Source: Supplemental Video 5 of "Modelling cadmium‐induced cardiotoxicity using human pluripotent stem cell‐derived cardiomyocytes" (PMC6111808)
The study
The authors differentiate H9 human embryonic stem cells into cardiomyocytes (H9-CMs), expose them to cadmium chloride (CdCl2), a heavy-metal salt, and study how the cells respond.

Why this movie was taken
It belongs to a dose series of three movies (0, 30 and 100 µM CdCl2, 24 h treatment) that follows the shape of beating clusters of H9-CMs. This one should be the 100 µM dose. It is a single panel of unstained cells in transmitted light, in grey tones, with black bars at both sides; there is no fluorescent marker. No clock or scale bar is printed, and the frame interval and magnification are not stated. It is unclear whether the movie spans the 24 h or is a short recording made at the end of treatment. Many of the file's frames are repeats.

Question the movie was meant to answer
What do the cells look like, and do they move or beat, at this dose of CdCl2?

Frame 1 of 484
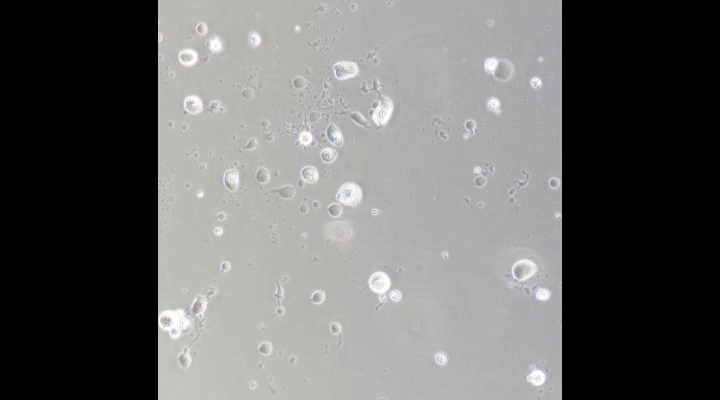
H9-CMs are heart muscle cells made from human embryonic stem cells. In healthy culture they lie flat on the dish, joined by adherens junctions and desmosomes and coupled electrically through gap junctions. Each action potential admits calcium, the sarcoplasmic reticulum releases more, and the sarcomeres shorten, so a whole cluster beats together. The experiment asks whether that survives cadmium. In other cells Cd2+ binds thiols, including glutathione (PMC5634692), damages mitochondria, blocks L-type calcium channels and disrupts E-cadherin adhesion, as in kidney tubule cells (PMC2873433), so it could stop beating even before it kills.

Here the dish shows no tissue organisation: no spread cluster or sheet, only scattered single cells and a few small clumps on mostly bare dish. Many cells have rounded up, bright at the edge in phase contrast because they are thick and barely attached. Some keep thin tails or spikes, probably retraction fibres left as a spread cell pulled in, and branched remnants look like pieces of cells left behind. Smooth, grey, low-contrast bodies are probably swollen blebs or dying cells that have leaked their contents; small granular spheres could be apoptotic fragments. This fits severe toxicity at 100 µM. Enzymatic digestion also rounds and separates cells, but the paper's untreated digested cultures keep spread, beating clusters among their round single cells, so digestion alone probably does not explain the absence of clusters. One frame cannot show whether any cell still beats.

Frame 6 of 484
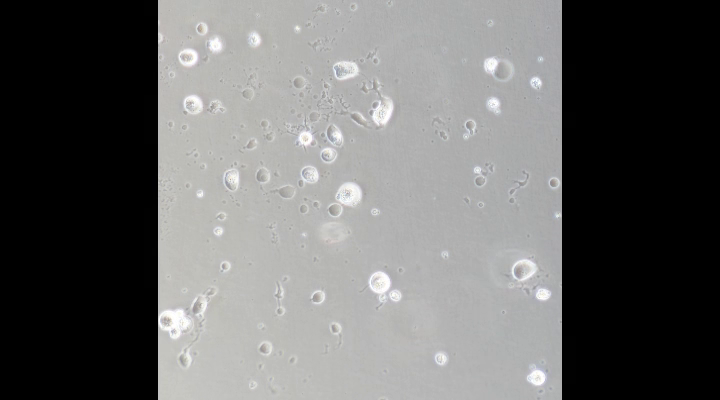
The cells on the dish do nothing visible over this interval: rounded H9-CMs, tailed cells and fine retraction fibres keep their shape and place, with no shortening, blebbing or crawling. What moves is above them. A pale, out-of-focus body near the largest granular cell slides a short way sideways, and a faint, broad halo beside the teardrop-shaped cell shifts the same way. The shared direction points to passive drift in the medium, probably of detached cells or cell remnants, rather than motility.

The rounded cells hold still while the fluid moves, so they are probably tethered by their remaining fibres or simply settled on the bottom. Such a small drift, with every thin process unchanged, suggests a short recording rather than a 24 h time-lapse. Cells that have lost beating would look like this, but two moments could both fall in the rest between beats, so arrest is not yet shown.

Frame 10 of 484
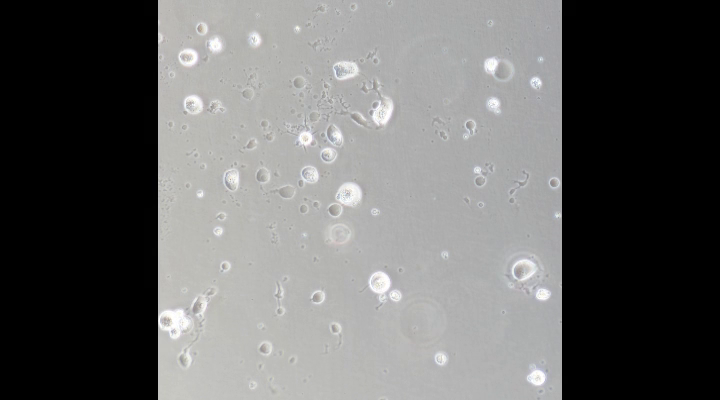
The attached H9-CMs again stay still: the large granular cell, the round cell with its fine fibres and the teardrop-shaped cell keep their outlines, with no twitch or bleb. The change is in the medium, which has reversed: the pale body below the granular cell swings back by about a quarter of its own width, roughly undoing its last step, and the broad rings over open dish and around the teardrop cell swing with it. The body, smeared lengthwise earlier, now appears round with a distinct rim, and the rings sharpen. Because the settled cells stay equally sharp, refocusing is unlikely; the fluid has probably slowed, leaving less motion blur.

Roundness suggests that at least the pale body is a detached cell or membrane-bound remnant, afloat after losing its adhesions, though its identity and viability cannot be read out of focus. The ring around the teardrop cell is therefore probably something passing above it, not swelling of its membrane. Objects far apart reverse together, so the medium is probably sloshing; this is no sign of beating, but so few moments cannot rule out slow or infrequent contraction.

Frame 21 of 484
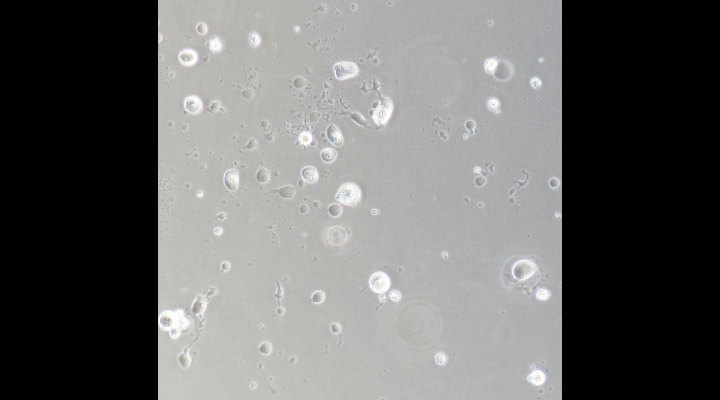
The attached H9-CMs still do no visible mechanical work: the granular cell, the round cell with its fine fibres, the spiky cell and the teardrop-shaped cell keep their outlines, without shortening, blebbing or pulling on their processes. Only the medium clearly moves, and it is still swinging. The pale round body and the broad rings almost stall, then slip back together, opposite to their last step, the body by roughly a seventh of its own width. Crawling cells would not reverse together and Brownian motion would scatter them, so bulk movement of the fluid is probably carrying detached cells or remnants to and fro.

The halo around the teardrop cell shifts while the cell beneath stays put, which supports an object floating above it rather than membrane swelling. The smaller swing suggests that the fluid is settling. Each distinct moment without a twitch makes regular beating less likely, but too few have been sampled to exclude it.

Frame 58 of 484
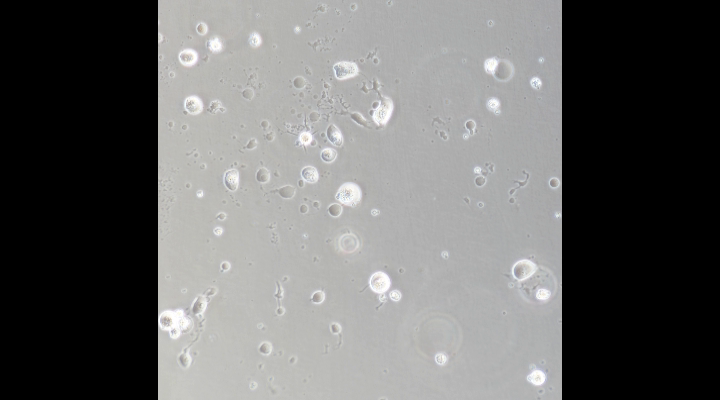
The medium stops swinging and settles into a one-way drift, carrying detached material over H9-CMs that do no visible mechanical work. The pale round body and the broad rings turn forward and then advance in small, fairly even steps. A large, faint ring travels further, about 1.4 times as far as the pale body. The more blurred objects probably float higher, where flow is faster than in the medium slowed by the dish floor, so this gradient further supports bulk flow over motility.

The halo has now slid off one side of the teardrop-shaped cell and surrounds its small granular neighbour, leaving the teardrop cell's outline unchanged and a fine process exposed. This all but settles that the halo was a floating object, not a swollen membrane.

The attached cells, including the granular cell and the one with fine fibres, show no twitch, blebbing or further retraction at any of several distinct moments. Regular beating looks increasingly unlikely, but stillness alone cannot separate dead cells from living, quiescent ones.

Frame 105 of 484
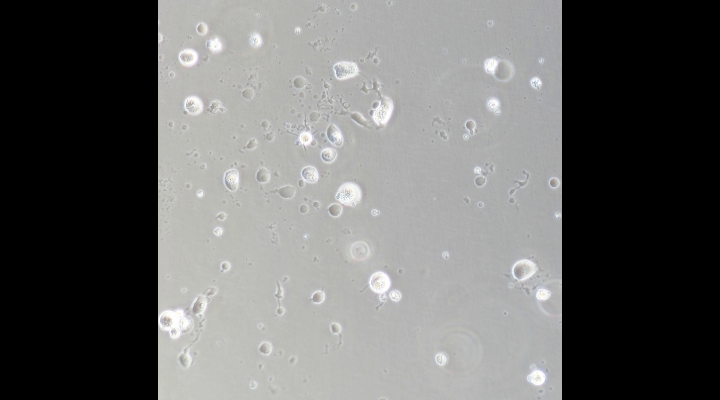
The attached H9-CMs still generate no visible force, while the medium keeps carrying detached material past them. The pale round body glides steadily toward the round cell with fine fibres, uncovering a small settled fragment that has not moved. The large faint ring goes the same way and about 1.6 times as far, which again fits objects floating higher in faster flow. Through this interval the motion runs one way with no back-and-forth, so it carries no sign of a beating rhythm.

The halo has now cleared the teardrop-shaped cell, whose fine processes are exposed and unbent. Neither it nor the cell with fibres shortens or tugs on its processes over several new distinct positions of the drift. A few tiny specks and one small bright cell on open dish creep very slightly downstream, so the flow probably nudges whatever is only loosely settled.

In the matched untreated movie, clusters shorten about every 70–85 frames, so more than one such interval has now passed here without a beat. Loss of regular beating is therefore better supported, but whether these cells are dead, or alive and non-contractile, remains open without a viability marker.

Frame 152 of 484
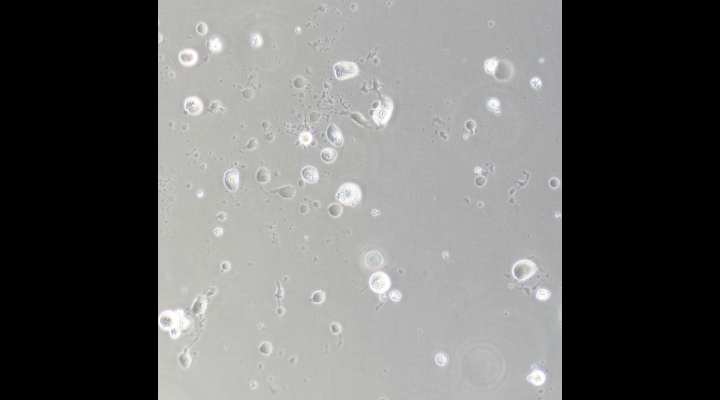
The attached H9-CMs still do no visible mechanical work, while detached material keeps streaming over them. The pale round body, probably a detached cell or membrane-bound remnant, has come close enough that its halo meets the edge of the round cell with fine fibres. It has not slowed or turned, and the cell beneath is neither pushed nor dented. The two are probably still at different heights, so they have not yet touched or stuck together.

The large ring again goes about 1.6 times as far. It has cleared the small settled cell it overlapped, and the halo has left the teardrop cell's granular neighbour. Both settled cells are exposed unchanged, so they are resting on or held to the dish while the medium flows above.

No attached cell shortens, blebs or pulls on its processes at any new position of the drift. This adds to the evidence against regular beating, but not to the evidence on whether these cells are alive.

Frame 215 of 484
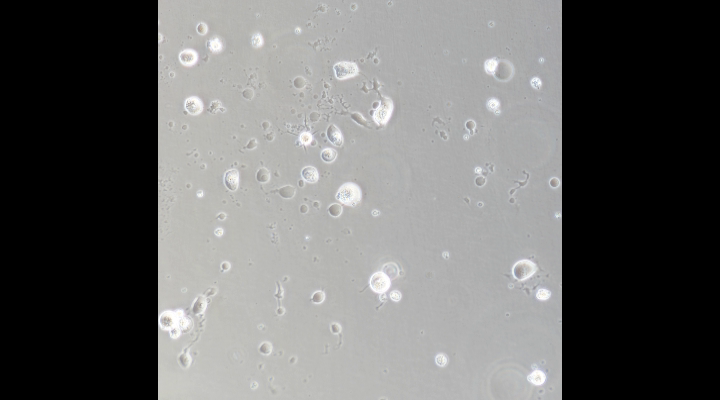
The attached H9-CMs still produce no visible force while the flow carries a loose body past one of them. The pale round body, probably a detached cell or membrane-bound remnant, now overlaps the edge of the round cell with fine fibres. It has crossed that edge on an almost straight path, without stopping or turning, and the cell below neither shifts nor bends its fibres. Two solid bodies at the same height would be expected to collide, so the pale one is most likely passing above. The passage shows no sign of adhesion between them, although overlap alone cannot exclude slight contact.

The large ring travels nearly twice as far and now reaches another bright cell, which stays put. A few tiny specks and one small bright cell on open dish keep creeping slightly downstream, so some debris and cells are probably only loosely settled. No attached cell shortens or blebs, so still no beating is seen, and viability remains unknown.

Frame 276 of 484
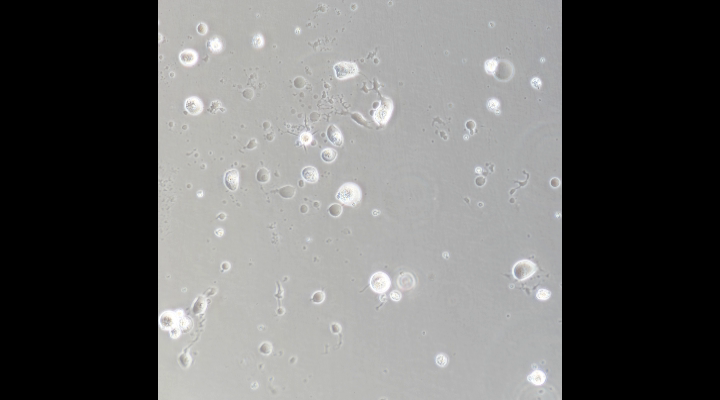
The flow has carried the loose body clear of the round H9-CM with fine fibres, so the two have not formed a lasting attachment. The body advances a little more slowly midway and then faster, but the higher-floating rings slow and quicken at the same moments, still moving nearly twice as far. The flow, not contact with the settled cell, therefore probably sets its speed. A small settled fragment shows through the body while the rim passes over it, which explains most of the detail that seems to shift inside the rim and removes the need for tumbling. The body thus rides above the dish floor, and its overlap with the edge of the round cell favours passage above that edge, although slight contact cannot be excluded. Nothing suggests active migration.

The settled cell keeps its outline and neither moves nor bends its fibres, so any force on it was too small to displace it. The large faint rings drift the same way and further, fitting faster flow higher up. No attached cell shortens or blebs, so there is still no sign of beating, and viability stays unknown.

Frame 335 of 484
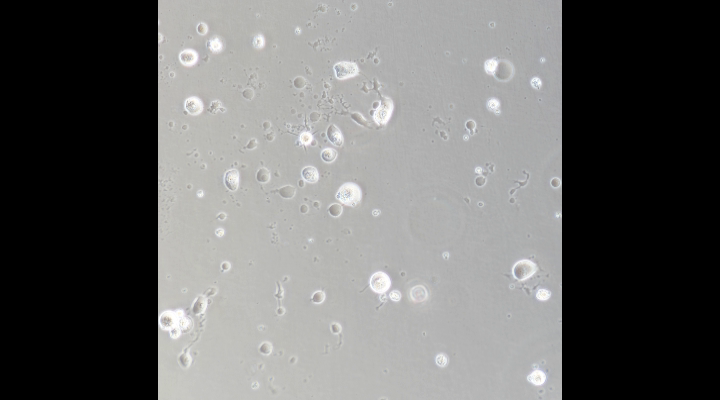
The flow keeps carrying the loose body away from the round H9-CM with fine fibres, now in small, fairly even steps with no sign of being held back. As it leaves, it fully uncovers a small settled fragment that has barely moved. The body therefore floated over that fragment without sweeping it along, so it rides at least slightly above the dish floor. Its rim looks slightly more angular than before, which could reflect tumbling or a small change in height. The largest faint ring again covers nearly twice the distance, so the flow gradient persists.

One small bright cell has by now crept about a third of its own width downstream since the start, and a bright speck creeps with it, so some apparently settled cells and debris are probably only weakly held. The larger rounded and tailed H9-CMs stay put, with no twitch, new bleb or pull on their processes. Adhesion thus differs between cells, while contraction remains undetected and viability unknown.

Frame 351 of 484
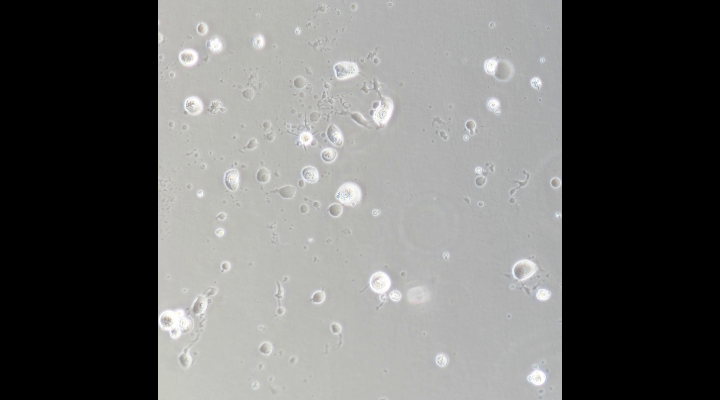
The medium's steady one-way flow breaks into a brief surge and recoil, while the attached H9-CMs do no visible mechanical work. The pale loose body hardly moves at first, jumps farther from the round cell with fine fibres, then swings back almost to where it was. The large faint rings end clearly upstream of their earlier positions, as expected if higher medium swings farther. The body's stretched outline and lost inner detail are probably motion blur from this faster movement, not deformation or lysis, since it looked equally smeared during the swing that opened the recording.

This back-and-forth is not evidence of beating: objects across the field reverse together, and no attached cell shortens or pulls on its processes. Medium sloshing after a disturbance to the dish is the likeliest cause, although a force from outside the view cannot be excluded. The teardrop-shaped cell and the round cell with fibres resist the swing, while the large granular cell and a few small bright cells rock with it by a tiny fraction of their width. That separates firm from weak anchorage, but shows nothing about viability.

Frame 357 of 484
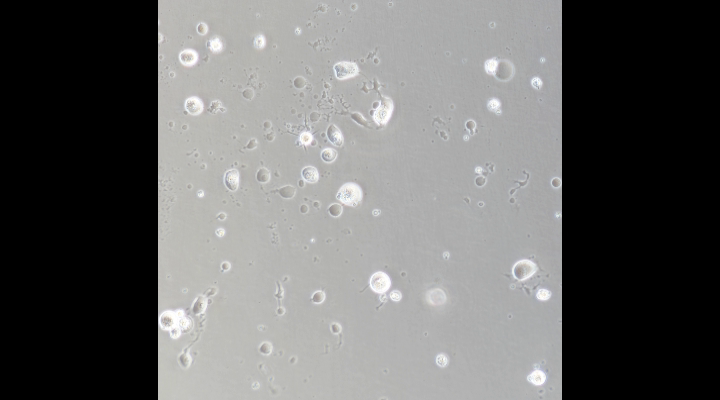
The medium has swung forward again after its recoil, carrying the pale loose body away from the round H9-CM with fine fibres by about its own width, a step far larger than those of the steady drift. The body looks round and rimmed once more, which supports motion blur rather than deformation or lysis as the cause of its stretched outline. The large faint rings nearly vanish over open dish, but faint smeared traces remain farther downstream, so they have probably been blurred by faster flow higher up rather than lost.

The swing also nudges the large granular cell, several small bright cells and a few specks slightly downstream, while the round cell with fibres, the teardrop-shaped cell and the grey body beside the granular cell stay put. This mixed response argues against a stage shift and suggests uneven anchorage. The granular cell moves without clear shortening, so this is probably passive rocking; there is still no sign of beating, and viability remains unknown.

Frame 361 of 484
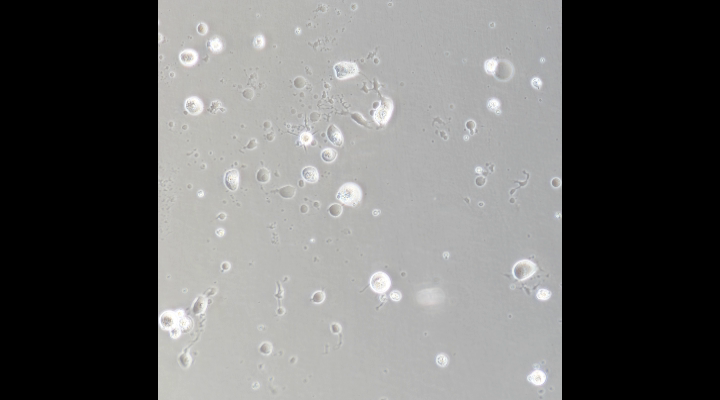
The medium has reversed a second time, so the disturbance is an oscillation rather than a single jolt. The pale loose body swings back toward the round H9-CM with fine fibres by roughly a quarter to a third of its own width. Its rim and inner detail smear again along the line of flow, and because this blur came and went with the previous swing, it marks fast movement during the exposure rather than lysis or a shape change.

The large granular cell and some small bright cells also shift very slightly back. Their movement follows each swing of the fluid, which fits weakly held cells rocking passively rather than contracting. The round cell with fibres and the teardrop-shaped cell stay put with their processes unbent.

The evenly lit background also brightens on each recoil and dims on the forward swing by one or two per cent, as a tilting liquid surface could do. This favours sloshing after a knock to the dish over a beating cluster outside the view, although the latter is not excluded. No cell in view shortens, and viability remains unknown.

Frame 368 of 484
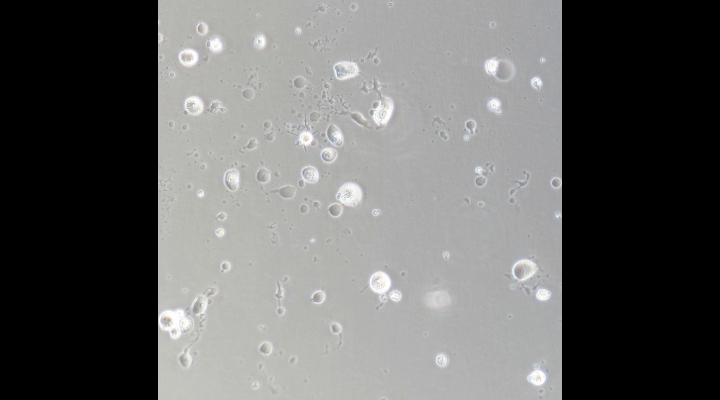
The medium swings forward a third time, so the disturbance is still oscillating. The pale loose body moves away from the round H9-CM with fine fibres by about a third of its width, undoing its last recoil. A round rim reappears at its downstream end with a smear trailing behind, as expected if the body moved quickly and then slowed within one exposure. It is therefore probably intact, not lysing. Very faint, broad arcs can be made out again over open dish, so the higher-floating material had been blurred rather than lost, and the fluid there may also be slowing.

A few small bright cells again shift very slightly downstream, near the limit of detection, while the large granular cell barely moves and the teardrop-shaped cell and its processes stay put. The movement follows the fluid's direction and no cell shortens, which fits passive rocking of weakly held cells. Beating remains undetected, and viability unknown.

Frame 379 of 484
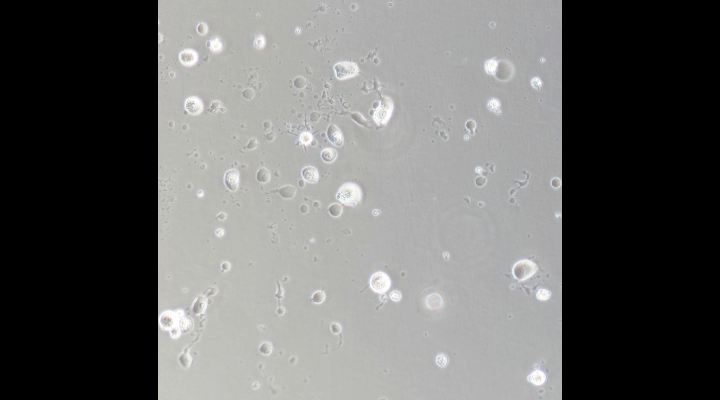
The oscillation in the medium appears to be dying down, while the attached H9-CMs still produce no visible force. The pale loose body drifts back toward the round cell with fine fibres, first a little and then further, by roughly a quarter of its width in all. This time its rim and inner detail stay crisp instead of smearing, so the recoil is probably slower than the earlier ones. The intact rim also further weakens the idea that it was lysing.

Broad rings stand out again over open dish and beside a bright tailed cell, in the places reached by the rings that had blurred. Motion blur therefore explains their disappearance better than loss.

A few small bright cells may slip back slightly, near the limit of detection, while the teardrop-shaped cell and its processes stay put. Fading motion fits sloshing after a knock better than a regularly beating cluster nearby. Viability remains unknown.

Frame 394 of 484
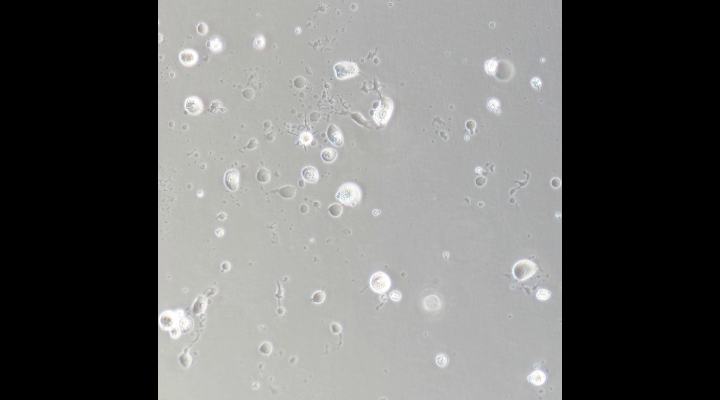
The medium is still oscillating, and the attached H9-CMs produce no visible force. The pale loose body first moves away from the round cell with fine fibres by about a sixth of its own width, almost stops as the flow turns, then swings back by about a quarter of its width, ending slightly nearer that cell than it began. This last swing is about as large as the previous recoil, so my reading that the motion was dying down was premature, and fading no longer argues clearly against a rhythmic source outside the view.

The broad rings are clear near the turning point and blur on the backswing, which supports motion blur rather than loss of the floating material.

The round cell, the teardrop-shaped cell and their fine processes stay put while the flow reverses, so nothing in view is driving it. Sloshing or repeated small disturbance of the dish remains likeliest, though a beating cluster elsewhere cannot be excluded. Viability remains unknown.

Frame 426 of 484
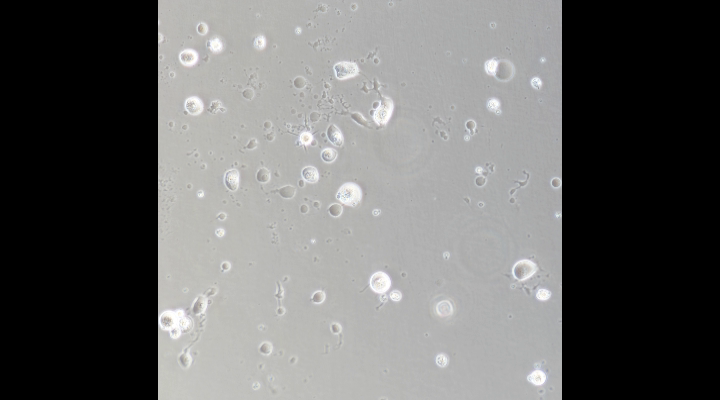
The swinging of the medium weakens into an uneven forward drift, while the attached H9-CMs still produce no visible force. The pale loose body moves away from the round cell with fine fibres by about two-thirds of its own width, in steps that alternate between clear advances and near-stalls with hints of slipping back. The broad rings share this stop-and-go rhythm and travel about 1.7 times as far, so the flow gradient is still present. The body's rim sharpens and the rings stand out again, as expected from slower flow and less motion blur.

The reversals have thus shrunk to hesitations superimposed on the drift. That fits fluid motion fading after a disturbance better than a regularly beating cluster outside the view, although intermittent beating there could also weaken.

A few small bright cells shift very slightly downstream, near the limit of detection, probably because they are weakly held. The round and teardrop-shaped cells stay put with their processes unbent. Beating remains undetected, and viability unknown.

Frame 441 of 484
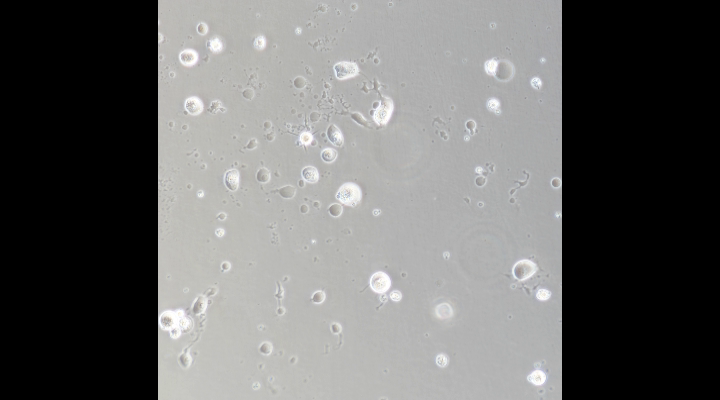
The medium swings once more while the attached H9-CMs stay still. The pale loose body first slips back toward the round H9-CM with fine fibres by about a sixth of its own width, then returns almost the same distance. Meanwhile it creeps roughly across the line of the swing by a similar small amount, at the slow pace it has kept in that direction throughout the recording. The faint broad rings make the same kind of swing and also end shifted sideways. The fluid therefore seems to combine a steady drift with a to-and-fro swing along a single line; independent motility would not be shared.

The body's inner detail softens and its outer halo becomes less distinct. Tumbling, a slight change in height or motion blur could each cause this, and none implies lysis.

The round, granular and teardrop-shaped cells keep their outlines, and their processes stay unbent. A smaller swing along the same line as before still fits residual fluid motion after a disturbance better than beating, although a source outside the view cannot be excluded. Viability remains unknown.

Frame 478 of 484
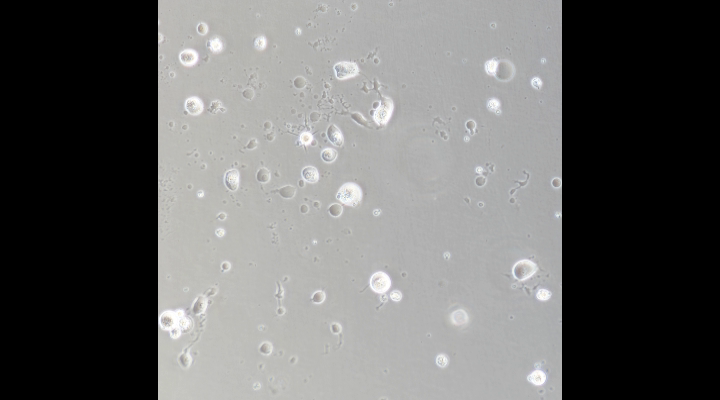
The flow carries loose material forward again, back on roughly the same oblique heading as the early drift, while the attached H9-CMs still generate no visible force. The pale body moves away from the round cell with fine fibres by about four-fifths of its own width. The first steps are small and uneven, then it jumps about a third to half a width at the end, when its rim softens, as earlier fast movements also blurred it. The broad rings go the same way and nearly twice as far; one now reaches the teardrop-shaped cell, whose outline and processes do not change.

The large granular cell, a few small bright cells and some specks shift very slightly downstream, again fitting weak anchorage and passive rocking. A fresh surge makes one knock dying away too simple; repeated small disturbances are likelier.

Near the end of the movie, no cell in view has visibly contracted, over a recording long enough for about six beats at the untreated clusters' rhythm. That fits the loss of organised beating expected from severe cadmium toxicity, but weak or rare contractions could be missed, and viability remains unknown.

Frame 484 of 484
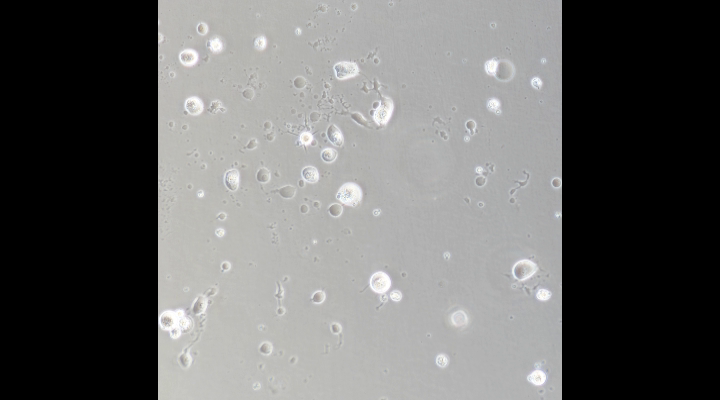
The flow has almost stalled after its last surge, and the attached H9-CMs still do no visible mechanical work. The pale loose body shifts by less than a tenth of its width, slightly across its earlier path. Its rim sharpens, and the broad rings over open dish and beside the teardrop-shaped cell become easier to see, as expected from slower fluid and less motion blur. Its rim has survived every surge, so it is probably still intact.

The round, granular and teardrop-shaped cells end the movie with their outlines and fine processes unchanged. All clear movement in the recording is therefore best explained by fluid carrying detached material and rocking weakly held cells.

If this is the 100 µM dose, the culture has probably lost both spread clusters and coordinated beating: the matched untreated movie also contains still, round single cells, but it keeps spread clusters that beat throughout. Rounding of single cells may therefore owe something to digestion, while the absence of beating clusters points to the treatment. The movie cannot separate blocked excitation or contraction from cell death; that needs calcium imaging and a viability marker.

